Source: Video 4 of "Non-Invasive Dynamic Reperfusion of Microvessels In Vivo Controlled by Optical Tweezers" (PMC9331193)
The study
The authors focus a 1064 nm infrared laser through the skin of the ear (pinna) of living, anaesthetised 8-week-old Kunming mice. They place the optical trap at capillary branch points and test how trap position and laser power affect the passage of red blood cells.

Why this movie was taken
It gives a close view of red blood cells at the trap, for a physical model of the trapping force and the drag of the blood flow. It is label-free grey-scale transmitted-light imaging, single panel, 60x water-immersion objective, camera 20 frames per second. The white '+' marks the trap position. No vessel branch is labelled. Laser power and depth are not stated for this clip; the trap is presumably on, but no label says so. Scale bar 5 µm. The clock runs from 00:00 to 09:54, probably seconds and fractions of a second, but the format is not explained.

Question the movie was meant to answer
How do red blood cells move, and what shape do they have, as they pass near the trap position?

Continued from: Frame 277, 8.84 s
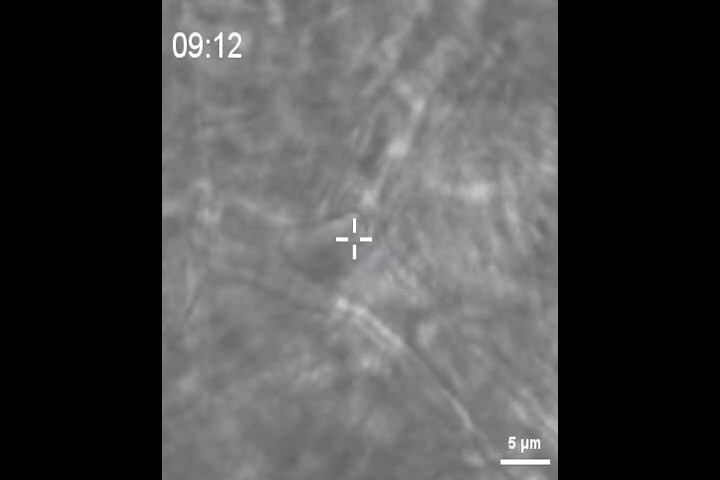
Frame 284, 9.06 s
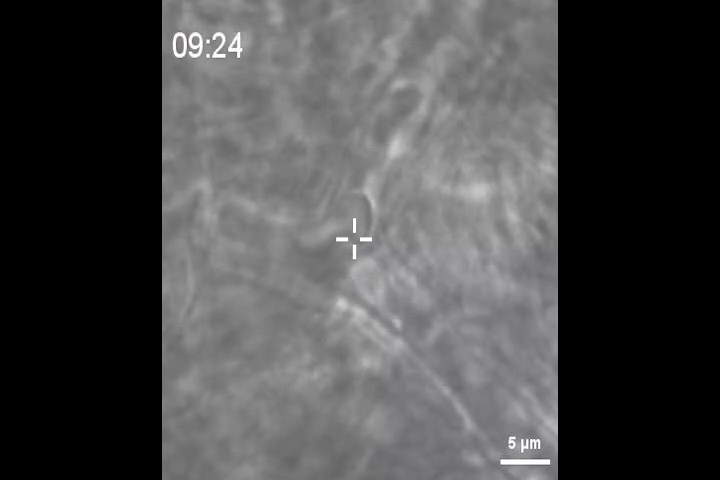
The fifth red cell, which was lingering in the mouth of the side branch, now enters the cleared neck. A small dome rises beside the focus from about 09:15 and stands 4–5 µm beyond it by 09:24, leaning against one neck wall, while the lobe the cell had in the side branch shortens from about 8 to 6 µm. The two parts move in step as one outline, so a single soft cell is straddling the fork and being drawn from one outlet into the other, as the first neck cell was near the start. The third cell's departure probably lowers resistance in the neck; optical pull at the focus could help to keep the lingering cell there until then.

A separate sixth cell arrives behind it. Its rounded pale front, clearly detached from the dome, reaches the mouth of the oblique vessel and moves 2–3 µm toward the focus over the last step, roughly 50 µm/s if the clock counts sixtieths.

Farther up the neck, about 16 µm from the focus, a dark oval gains a closed outline. It is the released third cell, now about 8 µm long, shortening as its spectrin skeleton recovers or the lumen widens.

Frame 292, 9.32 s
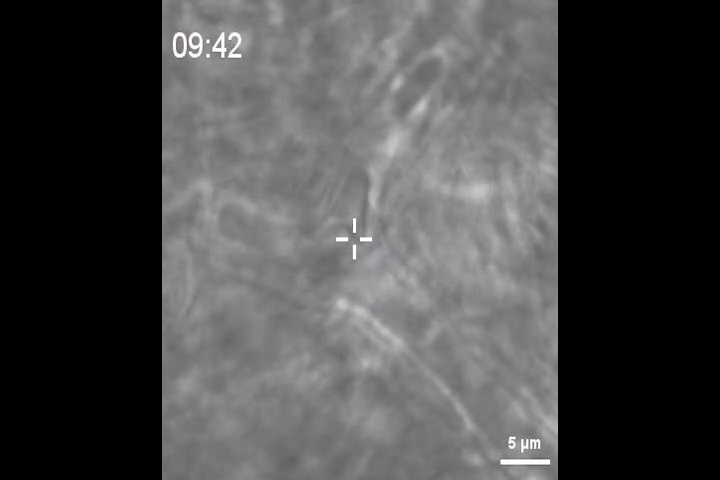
The neck entrance is occupied again, and the sixth red cell passes by into the side branch. By 09:33 its pale body lies just below the focus with a curved tail, 4–5 µm long, back to the lower corner; by 09:36 its pointed front is about 5–6 µm into the side branch, and by 09:39 the tail has left the corner. The swing matches the way cells turned into this branch earlier while another sat in the neck, so occupancy of the neck again goes with diversion.

The fifth cell meanwhile withdraws the last of its side-branch lobe and squeezes on. Its front creeps about 2 µm, to 6–7 µm beyond the focus, roughly 8 µm/s if the clock counts sixtieths. Its dark side edge straightens along the wall and still reaches almost to the focus with no closed rear, the same posture that preceded stretching in the other neck cells. Holding is plausible but not yet shown.

Farther up the neck, the third cell keeps its outline and moves away at roughly 13–15 µm/s, so the slowing at the entrance is local rather than caused by a queue ahead.

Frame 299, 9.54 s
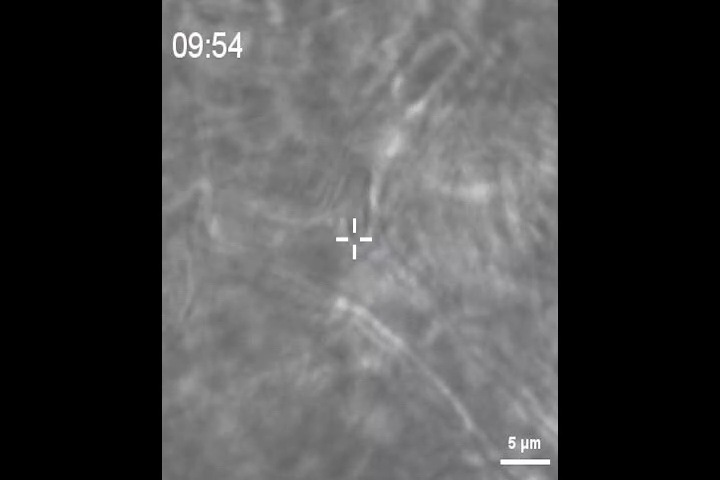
The fifth red cell nearly stalls in the neck with its rear region at the trap. From 09:42 to 09:54 its front gains only about 0.4 µm, to some 7 µm beyond the focus, while its dark side edge still reaches almost to the trap. A small pale lobe rounds up beside the focus from about 09:45 and persists, probably membrane folding at the retained rear. Only 0.2 s passes if the clock counts sixtieths, so this is a brief near-arrest.

The sixth cell leaves by the other outlet: its outline first trails back toward the focus, then closes by 09:51 into an oval about 8 µm long, whose near end is 6–7 µm along the side branch. The third cell keeps moving up the neck. Both outlets are therefore open and carrying cells while the fifth stands still beside the trap.

The movie ends before release. Repeated slowing, stretching and escape at this spot fits optical pull opposing plasma drag, but without a trap-off comparison at this fork, resistance from the neck itself or ordinary lingering cannot be excluded.

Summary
Red cells are soft, haemoglobin-rich discs driven by plasma through a capillary fork. The oblique vessel supplies it; the outlets are the neck, whose entrance lies at the trap, and a side branch. Times are from the clock, read as seconds and sixtieths. A cell already in the neck at 00:00 stretched and slipped free at about 00:36, while another passed into the side branch. A first cell then straddled both outlets, entered the neck (01:00), stretched and came free at 02:06. A second arrived at 02:15 and came free at 03:27. After a lull without cells, a third arrived at 05:12 and stayed stretched until 09:03. A fourth and fifth came in tandem (08:21): the fourth left by the side branch, and the fifth lingered at its mouth, then entered the cleared neck (09:15). A sixth took the side branch (09:36) as the fifth nearly stalled. Slowing, stretching and release fit optical pull opposing plasma drag, but the narrow neck could contribute.

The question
Cells approach along the oblique vessel at roughly 40–55 µm/s and cross the fork at 25–30 µm/s, folding or trailing a tail. In the neck the rear stays beside the trap while the front, first a smooth dome (01:00), creeps on at 2–11 µm/s. The body becomes a sleeve 2–3 µm wide and up to 12–13 µm long, about twice the resting diameter. The rear then thins, closes smoothly (02:12, 03:30), and the cell leaves at about 15 µm/s, shortening to 8–9 µm. Side-branch cells curl past the focus instead (00:12, 08:33, 09:36), and some pause in the branch mouth. The movie answers motion and outline well, but the marker hides rears and thickness is unseen. It cannot assign the slowing to the laser, because power, depth and trap-off passage at this fork are missing. Companion clips of another fork lean that way: cell material stayed beside the marked position, but cleared in clips without the marker. Earlier work has held single red cells in mouse-ear capillaries with an infrared trap (PMC7140472).

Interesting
First, route followed neck occupancy. Three cells left by the side branch (00:12, 08:45, 09:36), each while another cell sat at the neck entrance; cells entering the neck did so when it was empty or just clearing (00:39, 02:24, 05:27, 09:15). A retained cell may raise neck resistance and redirect followers. Confidence is moderate: the pattern is consistent but small, and cells also linger and sort at forks without a trap (PMC11480766). Many trap-on and trap-off passages, scoring occupancy and route, would test it.

Second, delays differed, about 1.5, 1.0 and 3.6 s for the first three cells from reaching the focus to a free rear, yet all four releases seen came when the front was about 12–13 µm beyond the focus. Release may depend on extension, through tension, a thinned rear or drag on a longer body, more than on time. The lumen may simply widen there. Confidence is moderate for the pattern, low for the cause. Moving the trap along the neck at fixed power would separate these.

Third, cells stayed about 10–11 µm long at release and shortened to 8–9 µm within about 0.4 s, suggesting elastic recovery by the spectrin skeleton. A roomier lumen is an equal alternative, so confidence is low. Labelling the plasma to measure lumen width, and filming faster in a straight capillary, would separate them.

